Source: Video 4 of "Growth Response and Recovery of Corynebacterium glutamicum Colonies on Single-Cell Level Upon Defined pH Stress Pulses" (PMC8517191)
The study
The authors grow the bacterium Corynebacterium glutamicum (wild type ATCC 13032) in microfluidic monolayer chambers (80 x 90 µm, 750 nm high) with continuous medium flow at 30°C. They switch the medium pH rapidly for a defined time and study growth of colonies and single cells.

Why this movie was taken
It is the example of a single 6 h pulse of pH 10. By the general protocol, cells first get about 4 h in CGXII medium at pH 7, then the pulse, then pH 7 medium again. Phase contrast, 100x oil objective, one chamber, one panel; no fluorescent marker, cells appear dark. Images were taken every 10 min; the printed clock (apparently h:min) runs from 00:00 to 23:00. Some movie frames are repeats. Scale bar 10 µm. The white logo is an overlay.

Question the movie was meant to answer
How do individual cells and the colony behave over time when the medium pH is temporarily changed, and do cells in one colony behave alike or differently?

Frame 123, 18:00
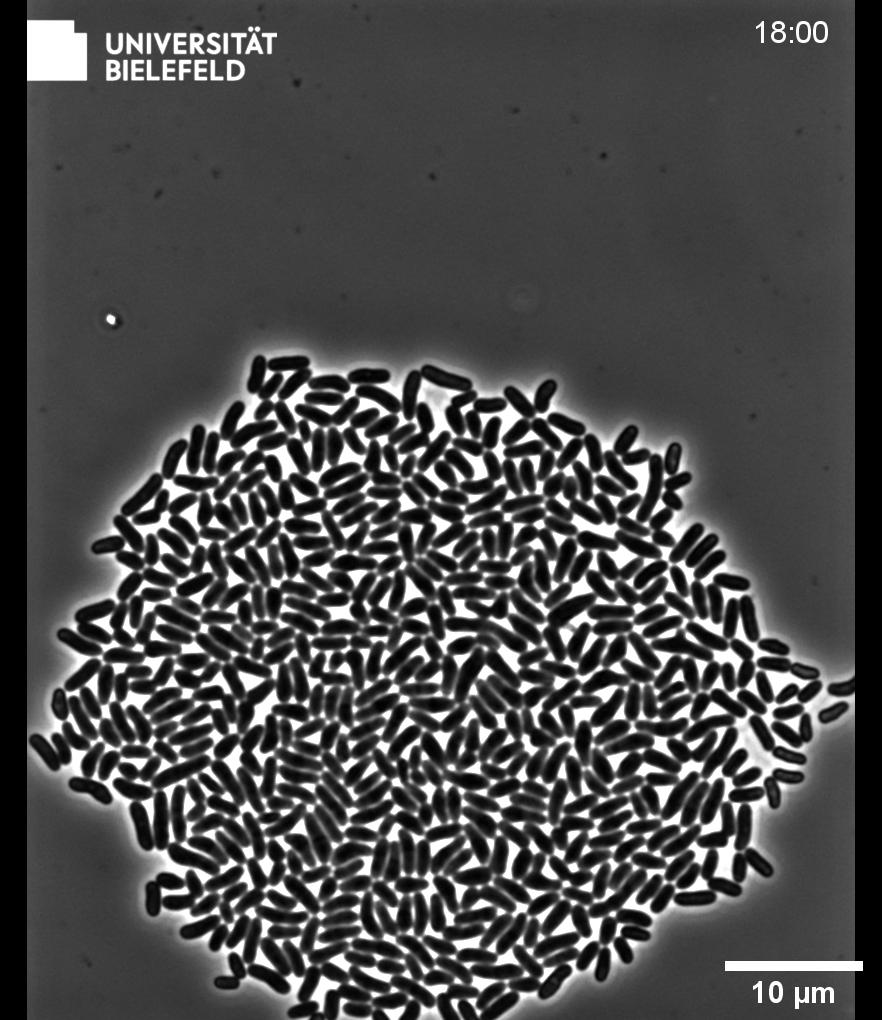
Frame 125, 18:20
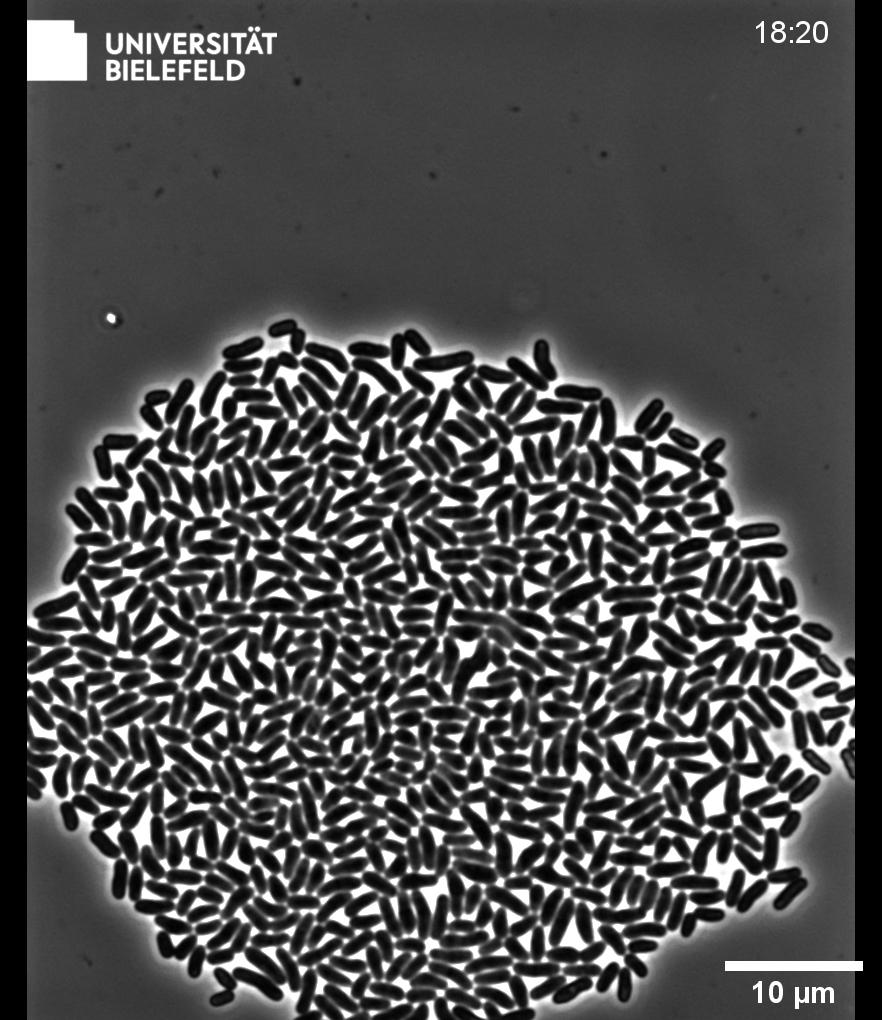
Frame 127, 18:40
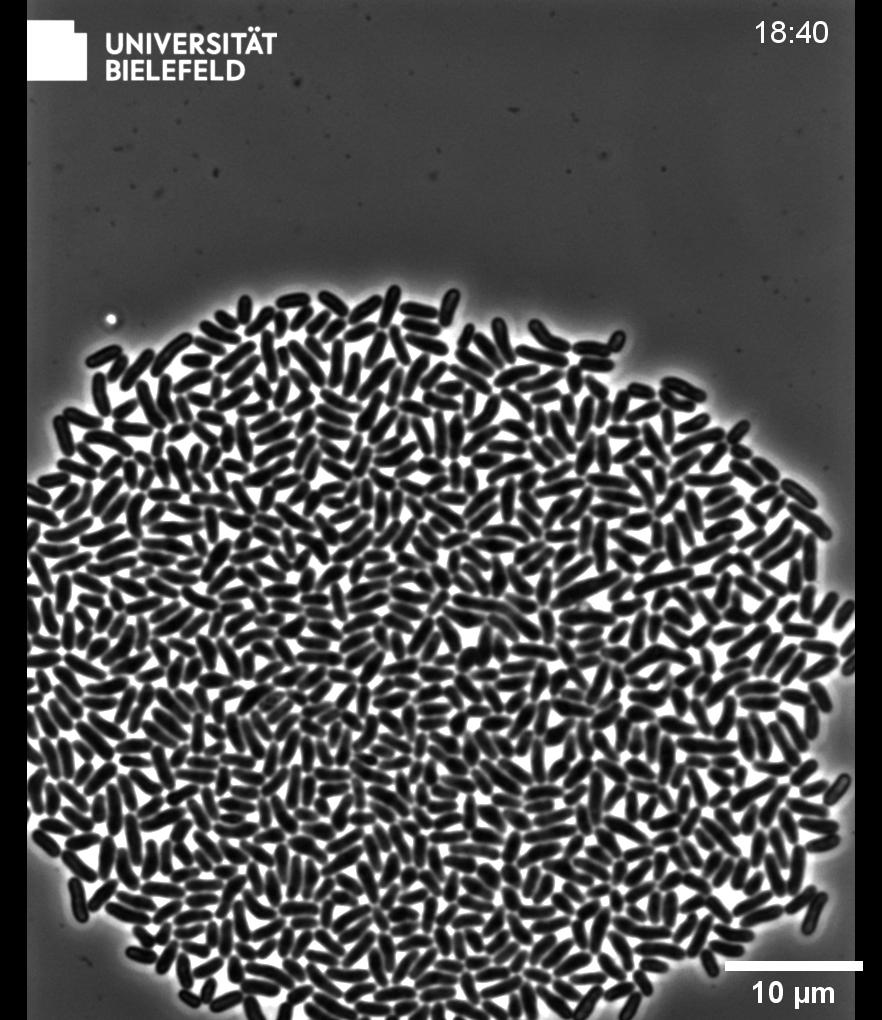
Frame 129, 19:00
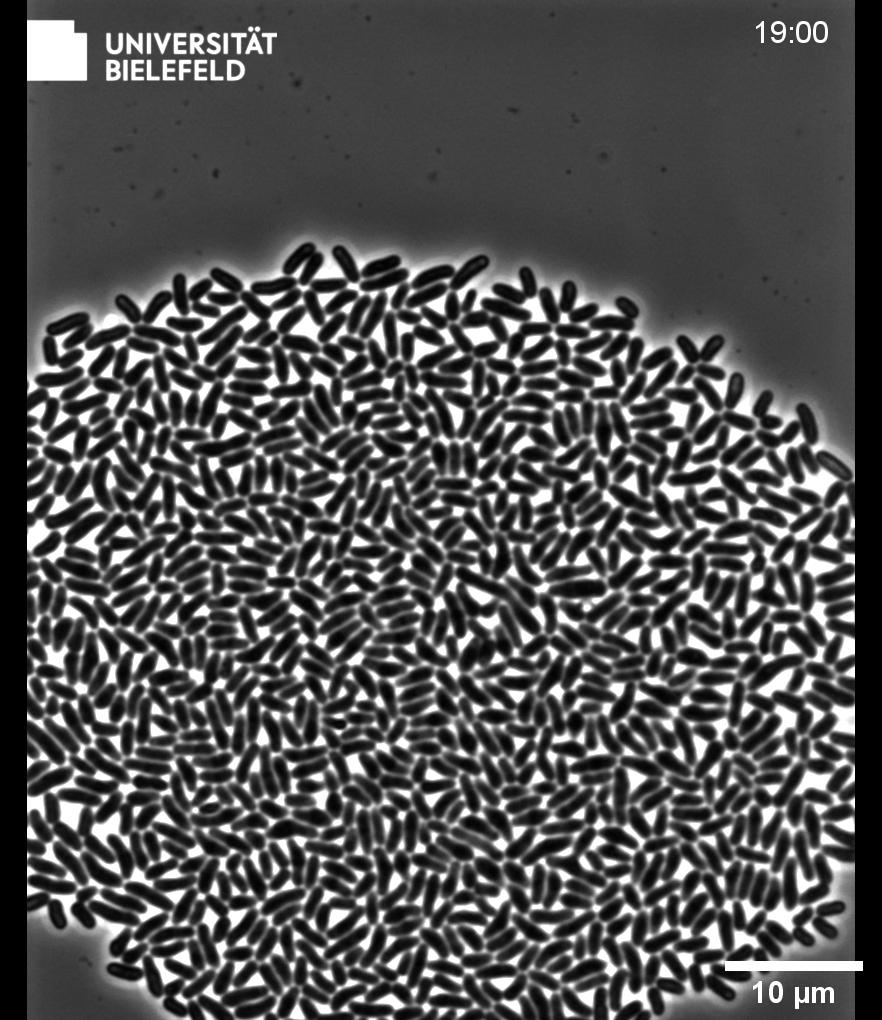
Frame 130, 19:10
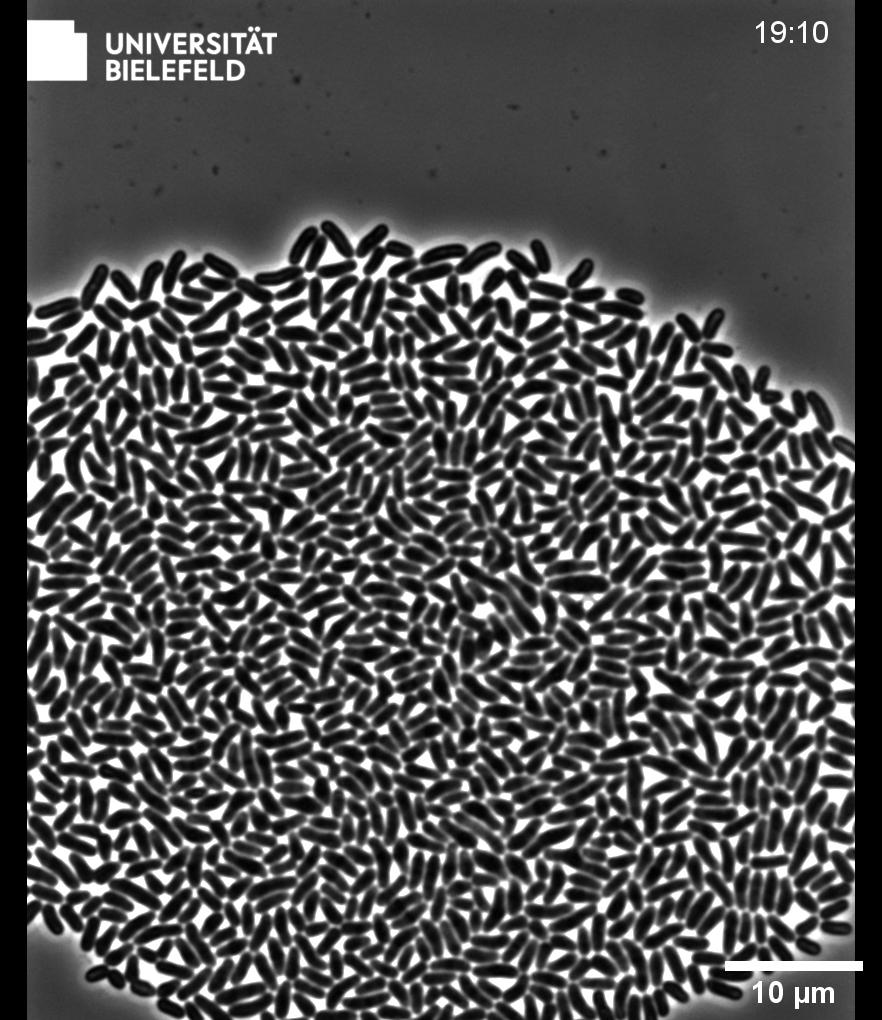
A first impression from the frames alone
Filaments emerge and persist many hours after the stress, among normally dividing neighbours. The frames show two cells reaching about 12-13 µm by 23:00 without visible division, while surrounding cells are about 2 µm. The kinked one is already a curved rod of about 7 µm at 18:20, some eight hours after growth resumed. Its mother lineage must have grown and probably divided since the pulse. Inference: retained damage, a mutation, a chromosome-segregation defect or an induced division block could persist in a few lineages. My notes found no filament this long late in the two 2 h examples, a weak link to the longer stress. Spontaneous filaments are possible without an unpulsed control.

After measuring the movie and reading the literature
Rare undividing filaments in a regrown bacterial colony
In one regrown colony, two bacteria kept lengthening without visible division until they were about 12-13 µm long, 13 hours after a pH shock; the cause is untested, and the movie is the same recording that the paper also publishes as its pH 5 example.

What cannot be tested comes first: there is no unpulsed colony, no marker for DNA damage or septa, and only one of five long cells was traced back. The cause is therefore open.

The filaments themselves are real. At 23:00 two cells measure 13.1 and 11.8 µm and three more 5.1-6.4 µm, among neighbours of about 2 µm. I could not count the colony reliably; 803 objects is an undercount because touching cells merged. Neither of the two long filaments visibly divides over 2.7 and 3.3 h of clean view. The kinked one was followed by eye to a 2.5 µm rod at 15:40, with a doubtful stretch where two bent cells overlap, and possibly to a division near 14:30. It gains about 1.45 µm/h in each of three long intervals, although single steps vary from 0.6 to 2.0. That is nearer linear than exponential, as expected if the poles keep building while division fails (inference).

The condition needs correcting. Video S2, labelled pH 5, is the same recording as this one, labelled pH 10: 11 of 11 matched frames correlate at 0.995-0.999. Growth stops at 4 h, resumes by 10.5 h, and cells divide within about 2-2.5 h of the pulse's end. The paper's plots put first divisions after 6 h of pH 10 at about 7.5 h or later, but about 2 h for pH 5. So the footage is probably pH 5, and S2 is no repeat.

Of two independent movies, none has a cell above 10 µm; the 2 h pH 10 movie has one of about 6.4 µm. This is weakly in favour of a longer pulse giving more filaments, and weakly against anything unique to it. One colony per condition decides nothing. Also, cells of roughly 6 µm appear soon after this pulse, so moderate length alone is not a late event.

The most ordinary reading is a sporadic SOS or prophage-type division block. The nearest paper I opened, PMC6173762, calls elongated shape typical of SOS-induced cells in this species and notes spontaneous prophage activation. Only the setting is new.

The source text does not mention these cells and says all daughters were viable with 69.7 min divisions; these are at least two visible exceptions in one colony. Figures 3, 4 and 5 do not show them. The images of supplementary Figs S1-S8, including S7, were not seen. Counting filaments in pulsed and unpulsed colonies of equal size, with SOS and membrane reporters, would decide.

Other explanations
(1) Stress damage retained through divisions, about 0.2. For: 6 h colony has 2 cells above 10 µm, the two 2 h colonies 0; unusually wide, long cells of roughly 6 µm appear early in regrowth. Against: n = 1 colony per condition, only one lineage traced and not to a named survivor, no unpulsed control.
(2) Mutation or chromosome-segregation/divisome defect, about 0.08. For: such mutants are known in this species (search results). Against: several separate cells.
(3) Chains of septated cells, about 0.07. For: septa are often invisible in phase. Against: no notch or snapping in 2 of 2; width minima in crowded areas are unreliable.
(4) Crowding or nutrient limits late on, about 0.03 alone. Against: S1 and S3 also look crowded by eye without such cells; density not measured, and they end at about 10.8 and 12.8 h after the pulse against 13 h here (assuming pulses start at 4 h). The kinked cell was already 9.2 µm at 10.3 h.
(5) Pulse survivors that never divided, about 0.02 for the kinked cell (2.5 µm at 15:40, probably newly born at 14:30); not excluded for the other four.

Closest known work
Nearest opened: PMC6173762 (passages read): C. glutamicum sub-populations with SOS and CGP3 prophage induction; elongated morphology 'typical for SOS-induced cells'; spontaneous CGP3 activation in ATCC 13032. Same: species, prophage-bearing background, rare elongated cells. Differs: iron, mitomycin C or dtxR mutant, with reporters, no pH pulse. It cites Nanda 2014 and Helfrich 2015 on single-cell SOS/prophage dynamics; neither opened. Left as new: only the setting, two long filaments late after a pH pulse in one colony.
Not opened, abstracts in search only: PMC8594916 (asymptotically linear growth in this species); PMC3566199, PMC6683498, PMC7118173 (segregation, ftsZ regulation, SepF); PMC3527273 (E. coli lineage variation under stress).

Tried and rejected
Automatic long-cell census: merged cells and some background, also calling many false long cells in S1 and S3, so no frequency comparison is possible. Template back-tracking: jumped at frames 108/109 and 102/103. Width profiles: minimum widths down to 0 from crossed boundaries, unreliable. S2 as repeat: same recording. Lineages of the horizontal and three shorter filaments: unresolved. My earlier claim that no comparably long cells occur early in regrowth: withdrawn, since cells of roughly 6 µm are visible at about 11:50-12:30. Searches for filamentation in descendants after acid stress: no match found, a limited search.

